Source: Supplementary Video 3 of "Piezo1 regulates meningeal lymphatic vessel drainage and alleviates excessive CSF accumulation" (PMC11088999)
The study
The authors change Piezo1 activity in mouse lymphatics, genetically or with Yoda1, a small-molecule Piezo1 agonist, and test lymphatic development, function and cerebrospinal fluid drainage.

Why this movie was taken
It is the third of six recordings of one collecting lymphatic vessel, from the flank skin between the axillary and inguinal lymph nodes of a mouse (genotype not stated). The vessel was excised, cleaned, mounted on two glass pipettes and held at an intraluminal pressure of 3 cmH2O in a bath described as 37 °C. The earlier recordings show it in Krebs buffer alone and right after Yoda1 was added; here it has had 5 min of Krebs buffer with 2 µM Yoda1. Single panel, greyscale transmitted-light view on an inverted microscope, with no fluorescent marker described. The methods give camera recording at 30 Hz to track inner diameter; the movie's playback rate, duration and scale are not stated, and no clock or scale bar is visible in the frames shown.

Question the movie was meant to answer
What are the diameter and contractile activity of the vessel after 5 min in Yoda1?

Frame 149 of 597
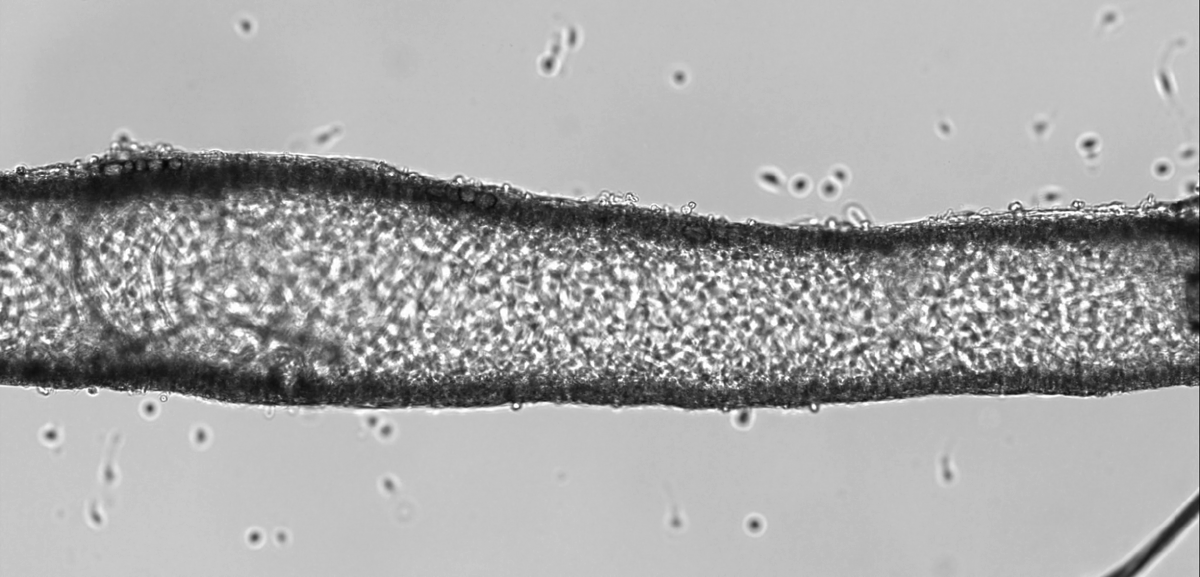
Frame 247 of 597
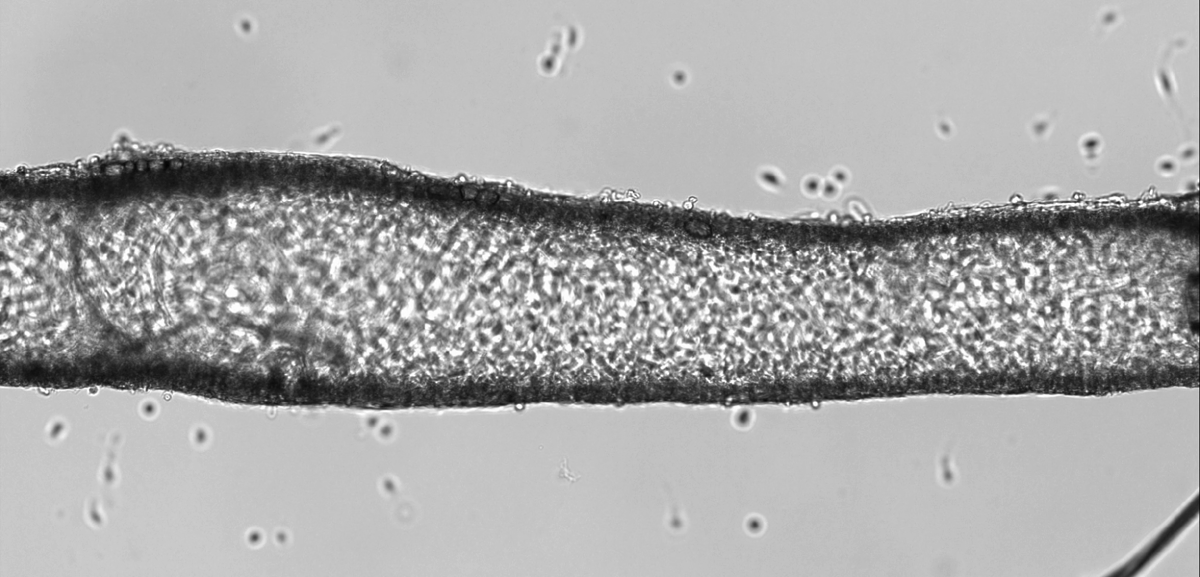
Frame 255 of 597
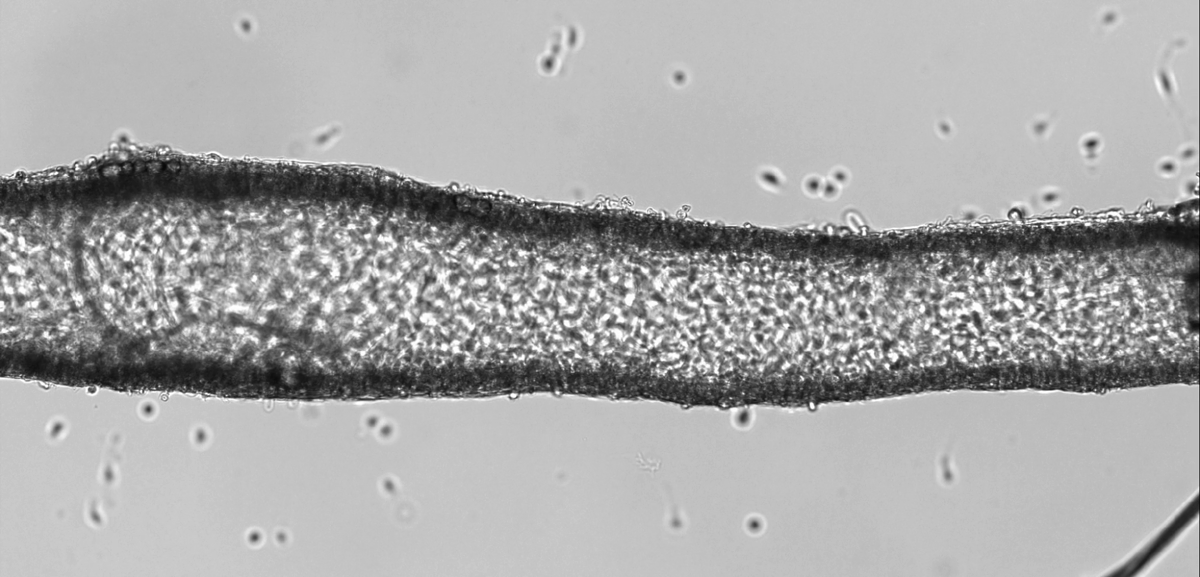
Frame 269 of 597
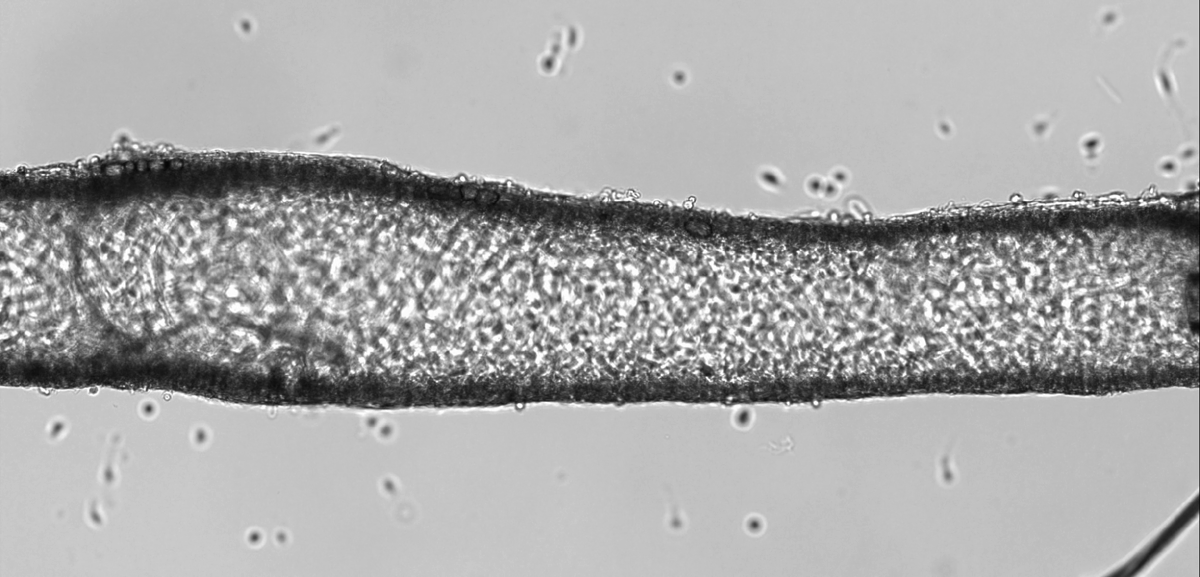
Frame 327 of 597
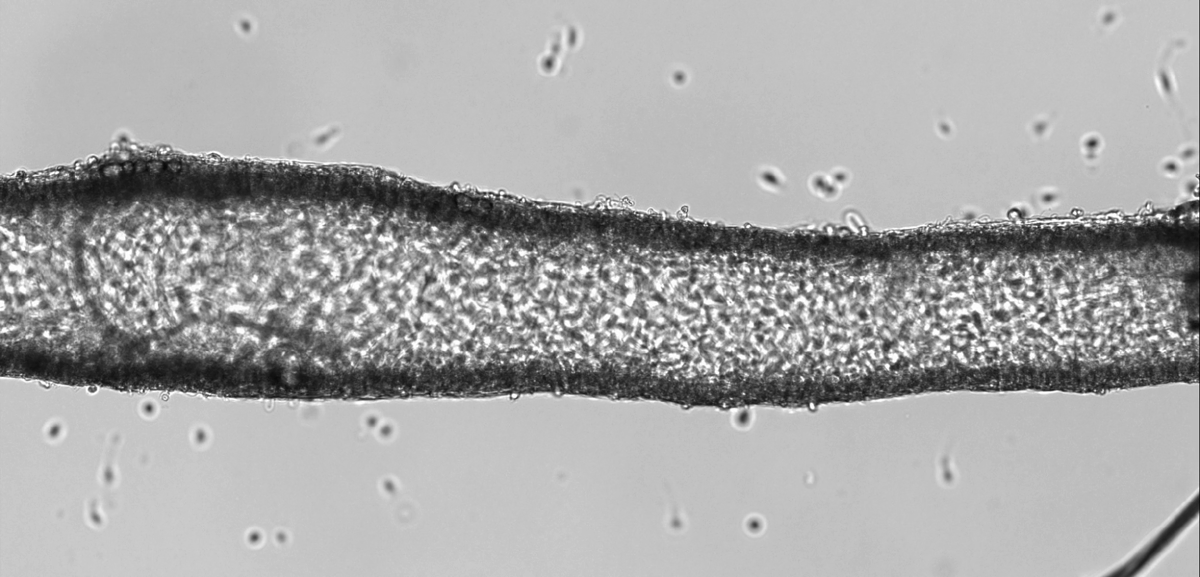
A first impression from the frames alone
The leading end of the contraction switches, and valve-end starts follow only long waits. Seen in frames: beats near 11, 57, 126, 148, 175, 248, 548 and 575 start at the end farthest from the valve. Beats near 102, 321, 386, 444 and 503 start nearer the valve, or at least no later there. Every valve-end start follows an interval of 45 frames or more, and every interval of 22-27 frames ends in a far-end beat. Relaxation order mostly follows contraction order. Established: pacemaking in lymphatic muscle is distributed, and the site that reaches threshold first entrains the rest through gap junctions. Inference: Yoda1, perhaps through nitric oxide, slows the dominant far-end site enough for a slower valve-end site to take over for four beats. The far end then regains command. Leads are about one frame, so certainty is moderate.

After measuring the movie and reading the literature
Slowed lymph vessel's contraction wave reverses direction
In one isolated mouse lymph vessel slowed by the Piezo1 drug Yoda1, 6 of 25 contraction waves entered the view from the end opposite to the usual one, and all 6 came after a long rest, but 6 other long rests were followed by ordinary waves.

The decisive tests, imaging of initiation sites, full-rate video, pressure records and a second vessel, cannot be run here. What follows is one vessel and six recordings.

A collecting lymphatic beats when muscle at one site reaches threshold and contraction spreads along the wall. The first reader said that in Yoda1 the leading end changes between beats. It does. With both walls tracked in 50 columns, 8 of 13 beats start at the far end, 1.2-1.8 frames ahead, and 5 of 13 (frames 105, 324, 389, 447, 506) at the valve side, 0.3-0.9 frames ahead, with none between. Three thresholds, inner diameter and relaxation order agree. The onset difference between classes runs almost linearly across the field. Two checks went against this: the bottom wall alone makes every lag negative, though the classes stay apart, and texture motion separates the classes in this movie but not in Video 2.

Across the vessel's recordings, reversed beats number 0 of 45 in Krebs, 1 of 12 just after Yoda1, 5 of 13 at five minutes, 2 of 48 in L-NAME alone and 0 of 94 in L-NAME plus Yoda1. The two in L-NAME alone fall in one dropped-wave episode during fast beating. They may be a slip rather than a switch, but they mean that reversal is not strictly tied to Yoda1 or to long rests.

The timing rule is half right. In the Yoda1-alone recordings, 6 of 6 reversals follow waits of 45 frames or more, and 0 of 11 short intervals end in one. But 6 of 12 long waits, up to 139 frames, end in ordinary beats. Fisher gives p = 0.014 pooled; a test that keeps serial order gives 0.06 pooled and 0.17 in this movie. A long rest may permit reversal; it does not ensure it.

The best account is two initiation regions at or beyond the ends of the view, the far one dominant in fast beating and losing some beats when beating slows. Direction is seen; pacemakers, slowing as the cause, and nitric oxide are untested. L-NAME restored fast beating, so drug and rate cannot be told apart.

The paper plots tone, amplitude, frequency and diameter, not direction. The nearest paper, PMC7600536, already describes up to two sites per isolated mouse vessel, mostly at the tied ends, and measures their switching. Rat vessels reverse too, with no significant NO effect, and vessels with overactive KATP channels slow and reverse. The sinus shape hints that the usual wave runs upstream, but the leaflets are not clear. What is left as new is the Yoda1 setting and a suggestive link to long rests.

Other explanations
1. Tracking or threshold artefact (about 3%). For: leads are about a frame; bottom wall alone gives all-negative lags; texture motion fails in Video 2. Against: no overlap between classes in outer and inner diameter, three thresholds, top or bottom wall, or relaxation.

2. Dropped, decimated or duplicate frames (<2%). A timing fault shifts all columns together and cannot reverse order; the only difference below 0.3 grey levels was at rest, frame 35.

3. Bending or axial sliding (about 5%). For: texture slides up to about 8 px. Against: sliding is similar in both classes and order also flips on relaxation.

4. Small pressure mismatch between pipettes as trigger (about 15%). For: PMC12148206 reports that very slight outflow-pressure changes switched direction. Against: pressure was nominally held at 3 cmH2O. Cannot be tested; no trace for this movie.

5. Cannulation-end pacemakers (about 40% that either site is of this type). For: ex vivo contractions mostly start at tied ends; a dark object, possibly a pipette tip, is at the right edge. It changes the meaning, not the observation.

6. Changed coupling rather than rate (about 15%). For: in PMC10194823 waves reverse with slowed conduction. Against: every Yoda1 beat crosses the field, with shorter lags than in Krebs.

7. Drift of the preparation with time (about 20%). For: one vessel, fixed order, no time control; far-end lag falls from about 2.6 to 1.1 frames through Video 2. Against: later Videos 5-6 show no reversal.

8. Chance clustering of reversals with long waits (about 15%). For: circular-shift p = 0.06. Against: 0 of 11 short intervals reversed.

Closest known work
Nearest: PMC7600536 (opened). Isolated mouse popliteal vessels are driven by at most two pacemaking sites, one usually dominant, mostly at the tied ends; a switching probability is defined and rises with Cx45 loss or downstream pressure. Same: two end sites, discrete switching. Differs: no Yoda1 or slowing, and no wait-length dependence in the passages read.

PMC12148206 (opened): rat mesenteric vessels favour retrograde waves, with antegrade ones in a minority; individual vessels reversed during flow, but flow/NO had no significant effect on direction. Differs: rat, flow and L-arginine; its group result argues against NO setting direction.

PMC10194823 (opened): KATP gain-of-function mouse vessels show multiple pacemakers and reversing waves. Differs: genetic, with impaired conduction.

PMC12425481 (opened): muscle cells are the pacemakers; isolated vessels typically show single initiation sites unless damaged or uncoupled.

PMC11088999 (source, opened): Yoda1 slows beating through eNOS; no direction analysis found.

Abstract or opening only: PMC10692214, PMC11384908.

Left as new: reversals during Yoda1 slowing in one vessel, and their confinement to long waits in those two recordings (6 of 6).

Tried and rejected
Bottom-wall lag: sign unusable (all 13 negative). Columns near the valve insertion (x about 84-180): excluded, onset not measurable there. Fixed escape interval: rejected by far-led beats after 73-139 frames. Lag set by interval among far beats: weak (r = -0.35, n = 7). Interval rule as significant: not kept, circular-shift p = 0.17 alone and 0.06 pooled. Video 4 as a clear pacemaker switch: not kept, a wave fades near x=444 and pairing across a phase slip makes the -3.9 lag; the -0.7 beat may be a real valve-side lead, so it is counted. Video 6 frame 3 (-5.4): edge pairing error, left out. Texture motion as a universal marker: fails in Video 2. Video 2 beat count: the partial beat at the start is unscored. First scoring of Videos 5 and 6 missed beats (44 and 40); rescored as 48 and 47. Not possible here: calcium or voltage imaging, pressure traces, 30 Hz data, a second vessel.

